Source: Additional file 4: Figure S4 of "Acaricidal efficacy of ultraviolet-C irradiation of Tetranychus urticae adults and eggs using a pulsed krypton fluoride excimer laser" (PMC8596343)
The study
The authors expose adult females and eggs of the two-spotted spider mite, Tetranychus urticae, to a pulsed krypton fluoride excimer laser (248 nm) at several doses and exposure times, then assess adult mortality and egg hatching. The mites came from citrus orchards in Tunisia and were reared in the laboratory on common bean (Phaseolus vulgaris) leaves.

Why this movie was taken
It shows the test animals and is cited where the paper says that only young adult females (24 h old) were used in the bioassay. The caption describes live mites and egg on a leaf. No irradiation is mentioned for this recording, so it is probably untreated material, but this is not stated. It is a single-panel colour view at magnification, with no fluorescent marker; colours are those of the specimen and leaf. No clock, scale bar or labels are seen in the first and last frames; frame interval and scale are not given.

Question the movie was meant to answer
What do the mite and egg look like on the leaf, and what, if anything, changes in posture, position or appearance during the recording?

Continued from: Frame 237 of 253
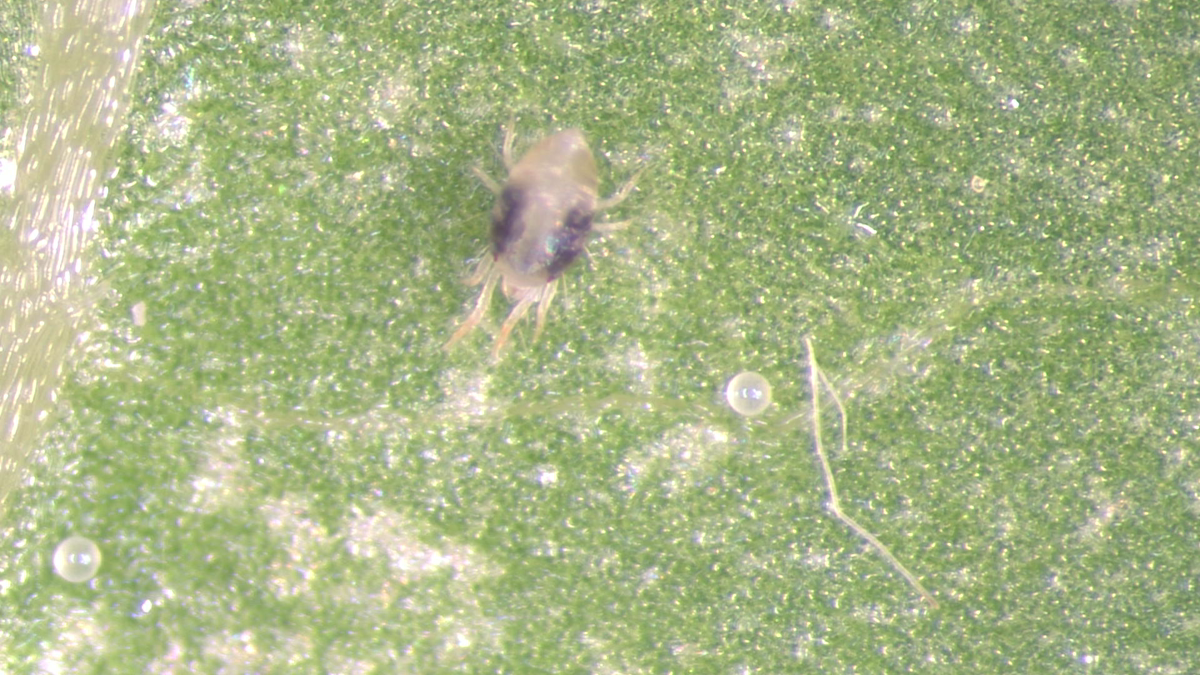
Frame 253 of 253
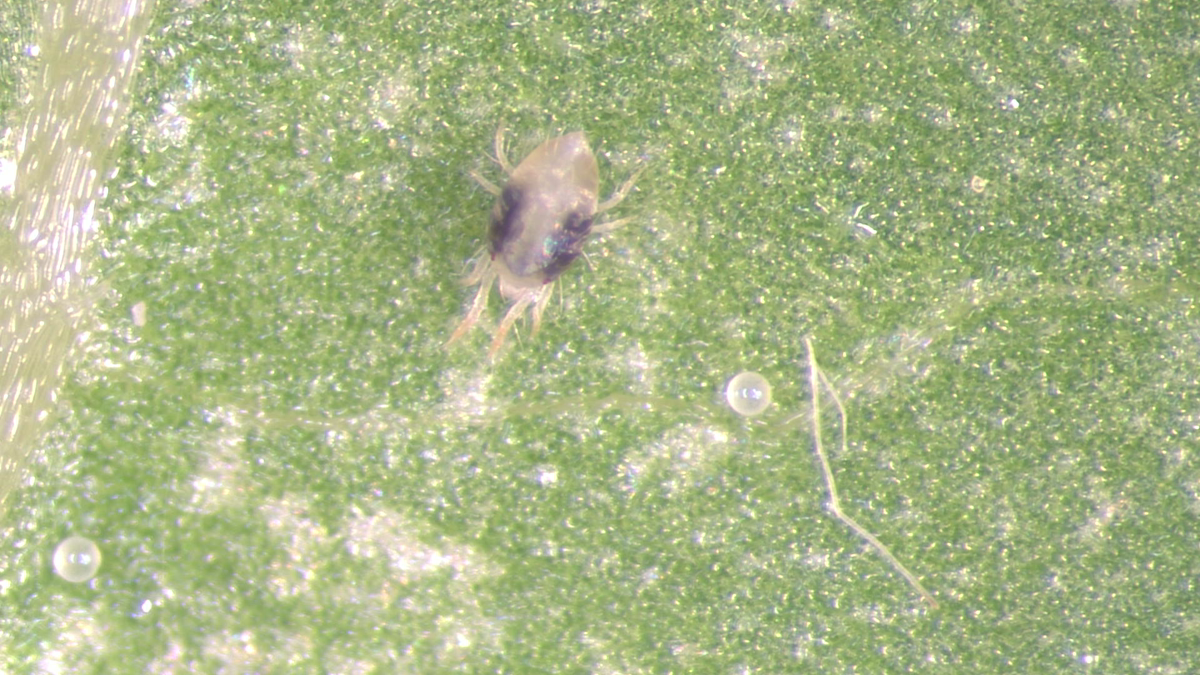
The resident ends her second pivot and settles into a new stance, so this was another brief posture reset and not the start of a walk. Her rear swings about 3 degrees further to her right at first and stays there for a few frames, then rebounds by about 5 degrees to her left and holds still for the last three or four frames. Her trunk sharpens early on, which fits her lowering or steadying her body as her leg muscles stop driving the turn. The slow rebound over planted feet resembles the easing back after her first turn.

Her right hindmost leg bows outward a little more while the other feet stay close to their footholds, probably a small redistribution of support. Her head end stays nearly in place through the rebound, again compatible with feeding or simply gripping with the forelegs; her stylets were never visible.

Both midgut patches keep their pattern, and I see no defecation or egg-laying. Her two pivots nearly cancel: she ends within about 4 degrees of her first heading and about a third of an egg diameter behind her first position, while her neighbours only passed through. The eggs remain clear and unchanged, so this short recording shows behaviour but tests neither development nor hatching.

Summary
Spider mites feed, rest and lay on the same leaf, whose pale patches here are probably older feeding scars. The resident, probably a young adult female, carries dark food in paired midgut patches and mostly holds her feet planted. Her right foreleg reaches out alone at about frame 30, again just before frame 52 and near frame 86, probably probing or resetting its grip. At frames 52–54 she heaves and swings her rear to her left by about 15 degrees, with her head end moving much less. A small trunk jerk at frame 222 and a pivot back at about frames 235–238 undo this, and by frame 253 she stands almost where she began, about a third of an egg diameter further back. Leg muscles probably flex on one side while the other side yields or pushes.

A smaller mite, probably a nymph, enters at about frames 88–94, stretches a foreleg almost to the nearer egg at frame 116, halts until frame 120, turns away and skirts the resident through frame 164, then creeps behind her until about frame 211. She draws back slightly as it runs up (frames 122–127) and passes (frames 135–137). A third, well-fed mite runs ahead of her, slows near the egg at frames 168–171, crosses a pale strand around frame 177 and leaves soon after frame 179. Both eggs remain unchanged.

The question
The movie answers the question partly. Appearance is clear: frames 1 and 253 show a translucent, tapered mite with eight legs and dark midgut patches, and two smooth, nearly clear, spherical eggs without visible eye spots. Posture changes are also clear: isolated foreleg reaches, two opposite pivots (frames 52–54 and 235–238) and small backward shifts, with almost no net travel. Her neighbours walk through. Neither eggs nor resident change visibly in form. The movie cannot confirm her 24 h age, feeding, egg viability or irradiation status, and without an untreated or irradiated comparison it says nothing about UV-C effects.

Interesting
1. The resident pivots twice about a nearly fixed head end, then each time eases back a few degrees. Stylets in the leaf could anchor her, but gripping forelegs would do the same. I am confident of the pivots and unsure of their cause. Feeding females of this species visibly pulse the hind body, and single feeding bouts last minutes to over half an hour (PMC4961969). A closer, timed recording of the hind body, with side-view video of the mouthparts, would test this.

2. The resident slid backward by about an eighth of an egg diameter as the small mite ran toward her, starting two to three egg diameters before it arrived, and again, less, as it passed. She showed no such shift when the third mite ran past. She may sense an approaching neighbour without touch, but she made a smaller backward shift when alone (frames 44–51). I am confident of the shifts, unsure that the visitor caused them. Many timed approaches, tapping the leaf alone, and matched periods without visitors would separate response from routine shifting.

3. Both visitors change pace near the same egg. The small one reaches a foreleg almost to it, halts and turns away; the third slows, then speeds up and passes. They may sense the egg or its silk, or the pale leaf beside it, or simply walk unevenly; two passes give low confidence. Tracking many mites past real eggs, washed eggs, glass beads and bare scars would test egg-specific slowing.

